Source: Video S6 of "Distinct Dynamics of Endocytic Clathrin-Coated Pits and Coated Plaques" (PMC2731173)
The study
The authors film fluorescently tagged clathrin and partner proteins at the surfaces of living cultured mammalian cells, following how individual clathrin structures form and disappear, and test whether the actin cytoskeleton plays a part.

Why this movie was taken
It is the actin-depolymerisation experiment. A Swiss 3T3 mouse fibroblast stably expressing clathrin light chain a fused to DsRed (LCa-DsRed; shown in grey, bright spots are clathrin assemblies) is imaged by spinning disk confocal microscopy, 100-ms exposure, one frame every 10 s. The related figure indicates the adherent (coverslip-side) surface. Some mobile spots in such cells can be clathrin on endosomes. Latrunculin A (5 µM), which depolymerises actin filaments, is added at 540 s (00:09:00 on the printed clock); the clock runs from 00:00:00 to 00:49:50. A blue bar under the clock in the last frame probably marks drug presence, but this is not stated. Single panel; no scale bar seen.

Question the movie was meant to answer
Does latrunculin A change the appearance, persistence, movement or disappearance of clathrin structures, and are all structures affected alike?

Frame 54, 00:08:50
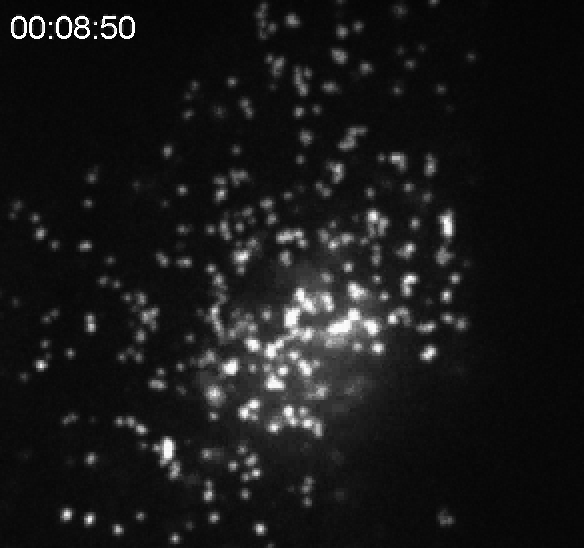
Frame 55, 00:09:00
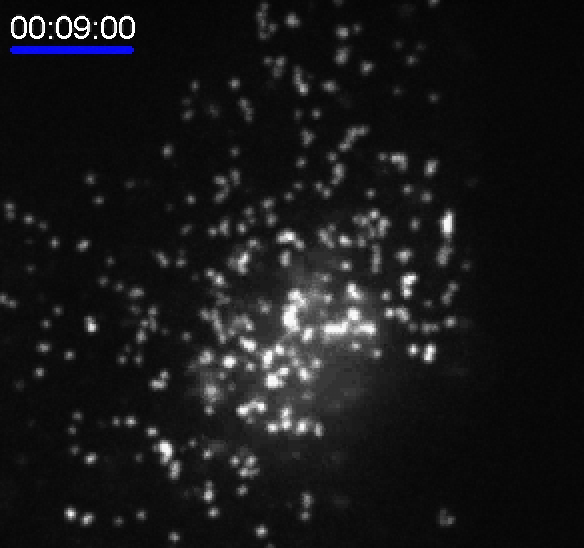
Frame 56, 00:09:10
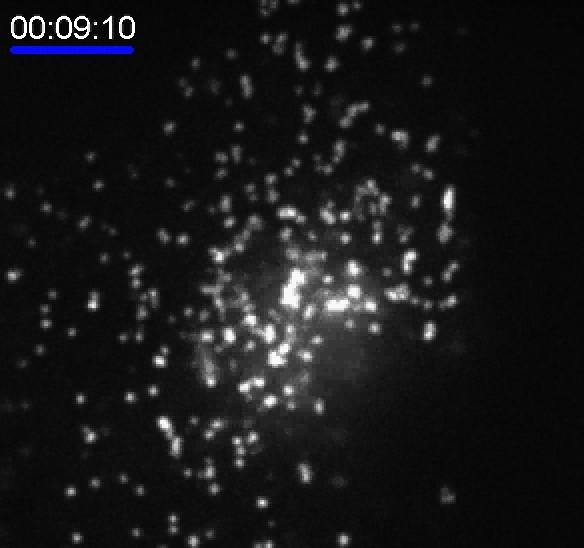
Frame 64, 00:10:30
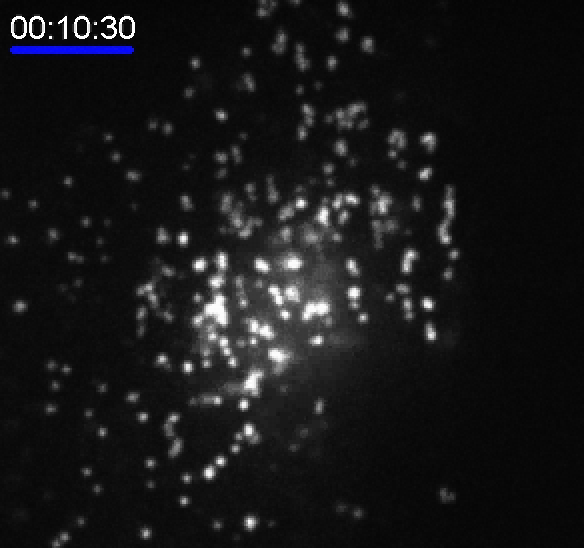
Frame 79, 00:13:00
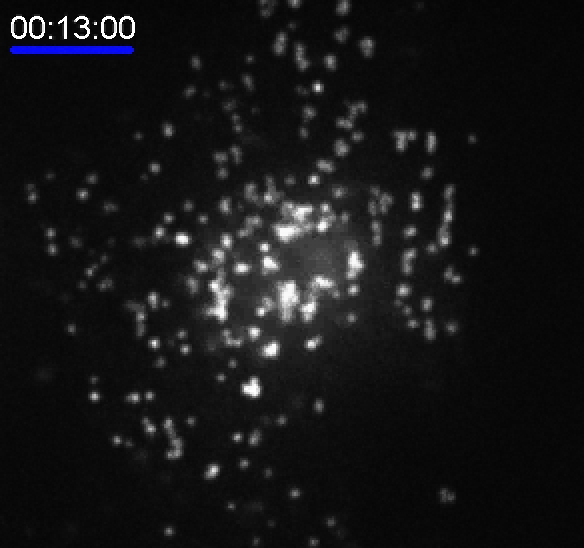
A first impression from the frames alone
One assembly is almost frozen for 40 minutes while other fixed sites fluctuate. Frames: this rod loses about half its signal just before the drug (notes), then stays a small, dim, lobed group with nearly constant shape and brightness to the end, whereas nearly every other fixed site changes beads, lobes or brightness. The membrane between it and the rest of the cell holds few or no spots after about frame 79, and the crowded zone has moved away. Inference: it may sit on membrane left behind or joined only by a thin retraction fibre, cut off from the cytosolic clathrin pool, Hsc70 and auxilin, so it neither grows nor uncoats. Alternatively it is a truly inert plaque. Its decline before the drug means latrunculin need not be the cause.

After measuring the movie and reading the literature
Clathrin patch stays quiet beyond a retreating cell
In one drug-treated fibroblast, one small clathrin patch beyond the retreated visible cell body stayed in place for 40 minutes and was the steadiest of 66 fixed patches for about 17 of those minutes, but it was not constant throughout and the movie cannot show whether it was cut off from the cell.

The decisive tests cannot be run here: this movie shows only clathrin, so neither membrane continuity nor clathrin exchange at the object can be measured. What follows is one object in one cell.

Latrunculin A is reported to freeze clathrin plaques in Swiss 3T3 cells. The first reader chose one small cluster, far from the crowded part, as more still than the rest and perhaps cut off.

The object is there. Before the drug it is part of a bright, shape-changing rod that shortens as the cell draws away. At frames 51-53 it loses half its light; only 3 of 65 other sites do so. The drug comes at frame 55, so it did not cause that loss.

It is not constant. It gains about 25% at frames 75-90, a rise exceeded by about a quarter of other sites, and its shape shifts slightly early on. It later falls to 0.70; others fall to a median of 0.76, so most of that is shared. For slow change over the whole period it ranks only 6 of 66.

Yet in frames 101-200 it is the steadiest of 66 sites on all four measures, varying 1.7% against 5.1% for the next and 19.5% for the median. It stays first among 31 sites of similar size and brightness and among the 20 most isolated. Over frames 61-300 it is first on three short-term measures. Adding its trace to empty patches in the cell does not reproduce the typical site's change, so lack of passing spots is not the whole reason.

The diffuse clathrin haze lies more than 100 pixels away by frame 120 and no fibre is visible. Haze is not membrane. The gain after the haze had gone argues weakly against isolation. In the one untreated retracting tail available (Video S2), no clathrin was seen left behind; 0 of 1 supports neither a general rule nor a drug effect.

The paper reports the freeze and lifetimes over 2,000 s, without drug intensity traces in the figures I could view. Fig. S1, the most relevant figure, could not be displayed. Another paper links plaques and retraction fibres through a low-turnover integrin scaffold but finds hardly any AP2 on the fibres.

Judgement: seen, an unusually steady plaque beyond the retreated haze. Inferred, an extreme of the reported freeze where little clathrin or pit traffic reaches. Separation from the cell is possible but untested. Membrane imaging and bleaching of such sites would decide.

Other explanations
(1) Membrane remnant or retraction-fibre adhesion cut off from cytosolic clathrin, Hsc70 and auxilin: about 25%. For: over 100 px from the haze; no fibre visible in long averages; 1.7% CV at frames 101-200. Against: 25% gain after the haze had gone; 0 of 1 retracting tails left clathrin; membrane not imaged.

(2) Ordinary latrunculin-frozen plaque under a thin unseen lamella, the extreme of a distribution: about 20%. For: rank only 6 of 66 or 12 of 70 for slow CV; late fall like others'. Against: clear gap from the next site in frames 101-200, also among matched sites.

(3) Quietness only because no spots pass nearby: about 5%. For: surrounding fluctuation correlates with shape change (rho 0.58). Against: implanting gives 0.15-0.17, not 0.34; it is still first among the most isolated sites.

(4) Dead aggregate or dirt: about 5%. For: constancy at frames 101-200. Against: before frame 52 it was a bright rod that changed shape and shortened.

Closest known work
Nearest: PMC2731173 (source, opened). Same movie, same general freeze of plaques under latrunculin A. What is left as new: one measured site, beyond the retreated haze, steadier than all other fixed sites in one window.

PMC5511353 (opened by keyword): latrunculin A increases plaques, depletes pits, plaques do not dissolve; no stranded plaque in passages read.

PMC10920918 (opened by keyword): plaques and retraction fibres share a low-turnover alphaV-beta5 integrin scaffold and fibres are left behind; but fibres show hardly any AP2, which counts somewhat against a coated patch on a fibre.

PMC10225744 (opened by keyword; no match for retraction, left behind, footprint, latrunculin, FRAP): reticular adhesions form at flat clathrin lattices.

PMC10397319, PMC9950420 (search only, not opened): migrasomes on retraction fibres; clathrin not mentioned in the openings.

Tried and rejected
A fixed mask gave a false jump from about 100 to 8,500 at frame 56; this is the field shift, so the object was tracked. Repeated frames: none found. Saturation: object maximum 119; many other sites saturate. Site-selection bias: sites were first chosen on frames 81-300 but measured from 61; repeated with sites chosen in the measured window and present throughout, and the rank held for the short-term measures but not for slow CV. Faint off-cell specks as focus reference: too dim and lacked the small drift seen at cell sites, so not relied on. Steady bleaching: intensity is flat for about 110 frames. Video S2 haze area: spoiled by compression colour blocks, so judged by eye; the spot detector still counted 1 at the end, in a region overlapping the cell's lower edge or blocks. Videos S1 (top surface) and S4 (no drug) are not tests.

